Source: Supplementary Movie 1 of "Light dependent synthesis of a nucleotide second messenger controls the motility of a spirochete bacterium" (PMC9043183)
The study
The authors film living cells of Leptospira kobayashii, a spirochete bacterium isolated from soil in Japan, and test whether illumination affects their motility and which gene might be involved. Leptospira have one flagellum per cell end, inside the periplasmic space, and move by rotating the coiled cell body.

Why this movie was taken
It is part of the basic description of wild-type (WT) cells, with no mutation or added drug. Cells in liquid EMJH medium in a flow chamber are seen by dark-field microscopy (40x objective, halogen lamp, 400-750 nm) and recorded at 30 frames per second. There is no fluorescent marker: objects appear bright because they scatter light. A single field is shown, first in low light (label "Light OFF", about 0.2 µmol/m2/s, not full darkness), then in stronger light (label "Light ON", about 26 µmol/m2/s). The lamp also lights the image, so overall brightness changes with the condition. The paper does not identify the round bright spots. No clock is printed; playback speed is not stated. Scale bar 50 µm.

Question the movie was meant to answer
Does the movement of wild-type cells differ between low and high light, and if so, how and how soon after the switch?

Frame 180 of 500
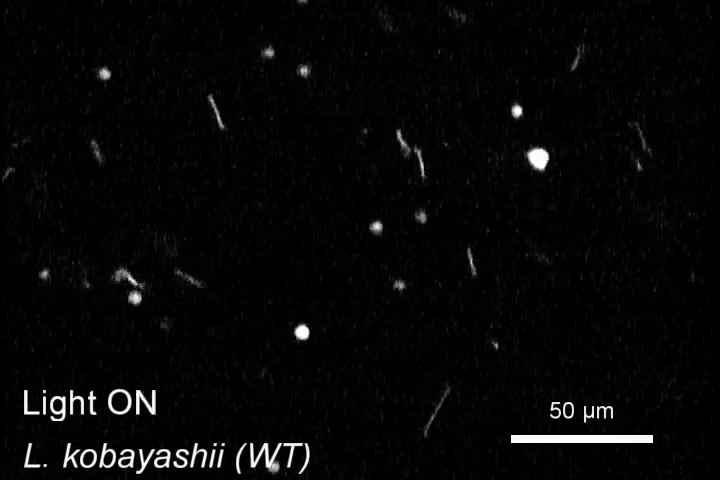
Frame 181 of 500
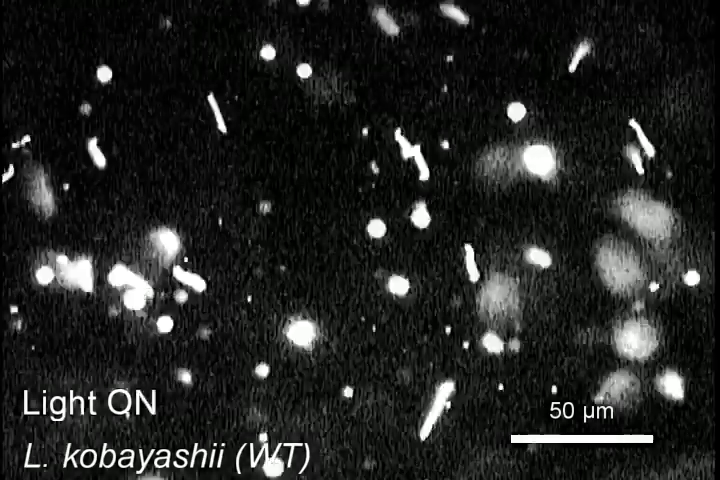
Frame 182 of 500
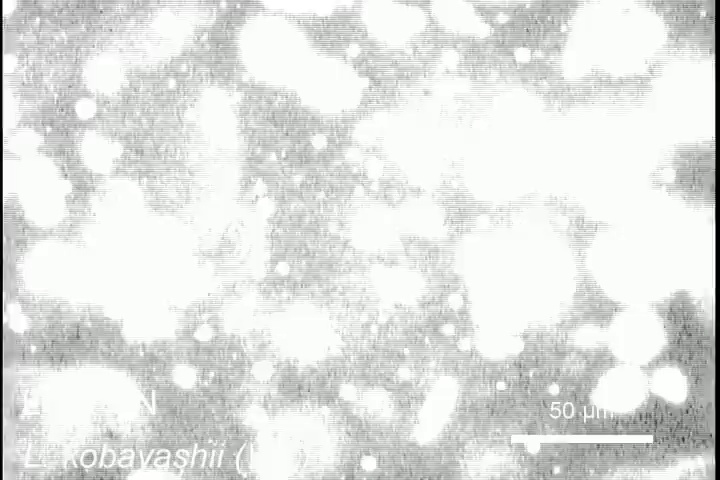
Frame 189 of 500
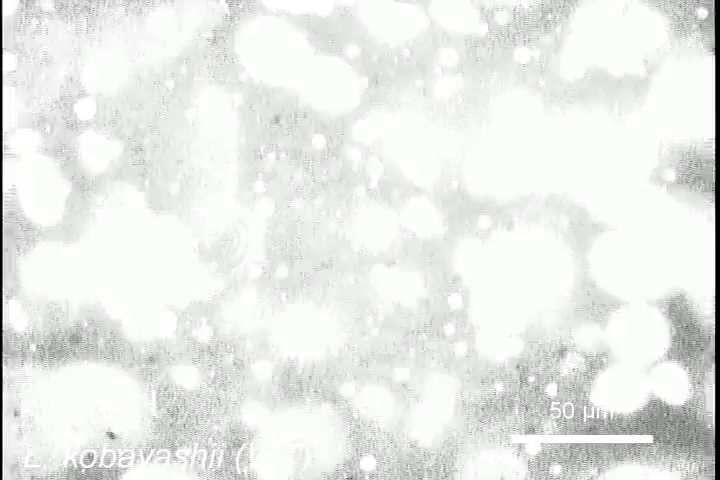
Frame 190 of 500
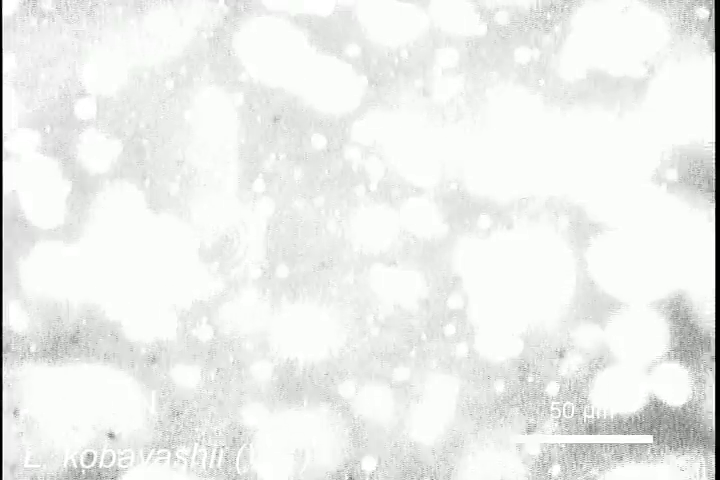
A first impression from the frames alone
Cells that were creeping in low light reverse along their own axis at the light step. Seen: the long rod ran toward its lower-left end at about 6-9 µm/s up to frame 180, was stalled at frame 193, then crept back the other way by frame 239. The drifting cell in the left cluster moved away from the cluster in low light, then ran the opposite way at near 20 µm/s. The small upper-left rod had crept slightly downward, then ran upward. Inference: the light increase may trigger coordinated motor reversal, not only stronger rotation. The notes describe the long rod's stop and the left swimmer's opposite heading separately and do not link them as one step-up reversal. Counterexamples exist: a rod at the upper right and the lower rod of the right-of-centre pair kept roughly the same heading, so this is not universal. Two of the three cases rest on small or partly tilt-related low-light displacements.

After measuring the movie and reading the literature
No sign that light makes spirochetes reverse together
When the light rose, one long soil spirochete stopped and backed up, but of the two other supposed cases one had turned round before the light and one had been almost idle, and across 12 cells direction changes were about as common as when the light did not change.

Leptospira kobayashii cells in dim light mostly spin in place; brighter light makes them swim. The first reader saw three cells reverse at the light step and suggested that light triggers coordinated motor reversal. Deciding that would need repeated steps, sham steps in the same cells, a step in the mutant and labelled poles; this single movie has none of them. What can be tested is whether direction changes are commoner at the step than elsewhere. They are not detectably so.

Of the three named cells, one holds. The long rod swam toward its lower-left end at 7.6 µm/s, was motionless by frames 196-203, then backed up at 3.5 µm/s. Both ends moved together, so tilt is not the cause. Its stop lies within 0.4 s of saturated image. The left-cluster cell had turned back nearly a second before the light and then only sped up in that direction. The upper-left rod was almost idle before the step, and its earlier shift came while it turned and tilted. One supposed counterexample, the lower rod of the right-of-centre pair, did switch direction, although it was idle just before.

I followed 14 cells; 12 had a usable signed velocity on both sides. With 1-s windows 7 of 12 went the opposite way, against 40% in identical windows inside low light; this is the result most favourable to the claim (P 0.16). Requiring more than 1 µm/s on both sides gave 4 of 8 against 45%; more than 2 µm/s, 1 of 4 against 17%. With 0.5-s windows it was 4 of 12 against 42%. The light-insensitive mutant in constant light changed direction in 34% of windows per cell. Ten of the 14 cells changed sign during low light alone. Numbers are small and sham windows overlap, so a moderate effect is not excluded.

The simplest account, inferred, is that cells jiggle back and forth in low light, and light then starts swimming without a detectable link to the last creep. This agrees with the paper, which reports fewer reversals in stronger light. Its Fig. 1c already plots cells drifting either way in low light and a few dipping before they set off, though direction before and after is not compared. An earlier study shows reversal in this species at an agar border, without a light step.

What remains is one cell: a steady low-light swimmer that stopped and backed up. Three other cells with measurable speed on both sides kept their direction.

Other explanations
1. Light-triggered coordinated reversal (first reader's reading), about 10%. For: 7 of 12 opposite without threshold. Against: 5 of 12 keep direction; excess vanishes with 0.5-s windows (4 of 12) and with thresholds; one of its three named cases reversed earlier.

2. Reversal only in cells already swimming steadily in low light, about 6%. For: long rod stalled, then reversed 0.4-0.75 s after the step. Against: 1 of 4 cells above 2 µm/s on both sides; the other 3 (left-cluster cell, left pair rod, R470) kept direction.

3. Display, tilt or halo artefact, about 3% for the long rod: both ends move together and length stays about 64-73 px from frame 134. It is a real concern for the upper-left rod.

4. Bulk flow or stage movement: excluded for the long rod by stationary spots and differently directed neighbours.

The remainder, about 6%, is for causes not considered.

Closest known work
Nearest opened: PMC9043183 (source): same cells and step, light suppresses reversal and starts directed swimming, Fig. 1c traces include direction changes at or after the step. Different: no signed pre/post comparison.
PMC7434897 (opened, reversal passages): reversal in L. kobayashii, none seen in liquid, frequent when one end is in agar; no light step.
Not opened, search openings only: PMC13079933 (Vibrio cholerae, light raises cAMP and speed), PMC5325543 (Euglena step-up responses).
Left as new: only a signed comparison in 12 cells with a null result, and one stop-and-reverse in a steady low-light swimmer. Searches returned no report of light-triggered reversal in Leptospira.

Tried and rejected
First tracker merged the right-of-centre pair in low light and lost the left-cluster cell in bright light; both were re-tracked with other thresholds and checked by eye. The left-cluster gap displacement of -17.8 µm in a check is an artefact of its late light track (from frame 220) and is not used. Its light window is therefore later than for other cells. Two upper-right rods merged in bright light and were dropped. Frames 182-192 were not tracked. An earlier statement that nothing suggested an excess was narrowed after a check, where 7 of 12 cells are opposite with 1-s windows and no threshold (P 0.16). Resampling P values are rough because sham windows overlap.

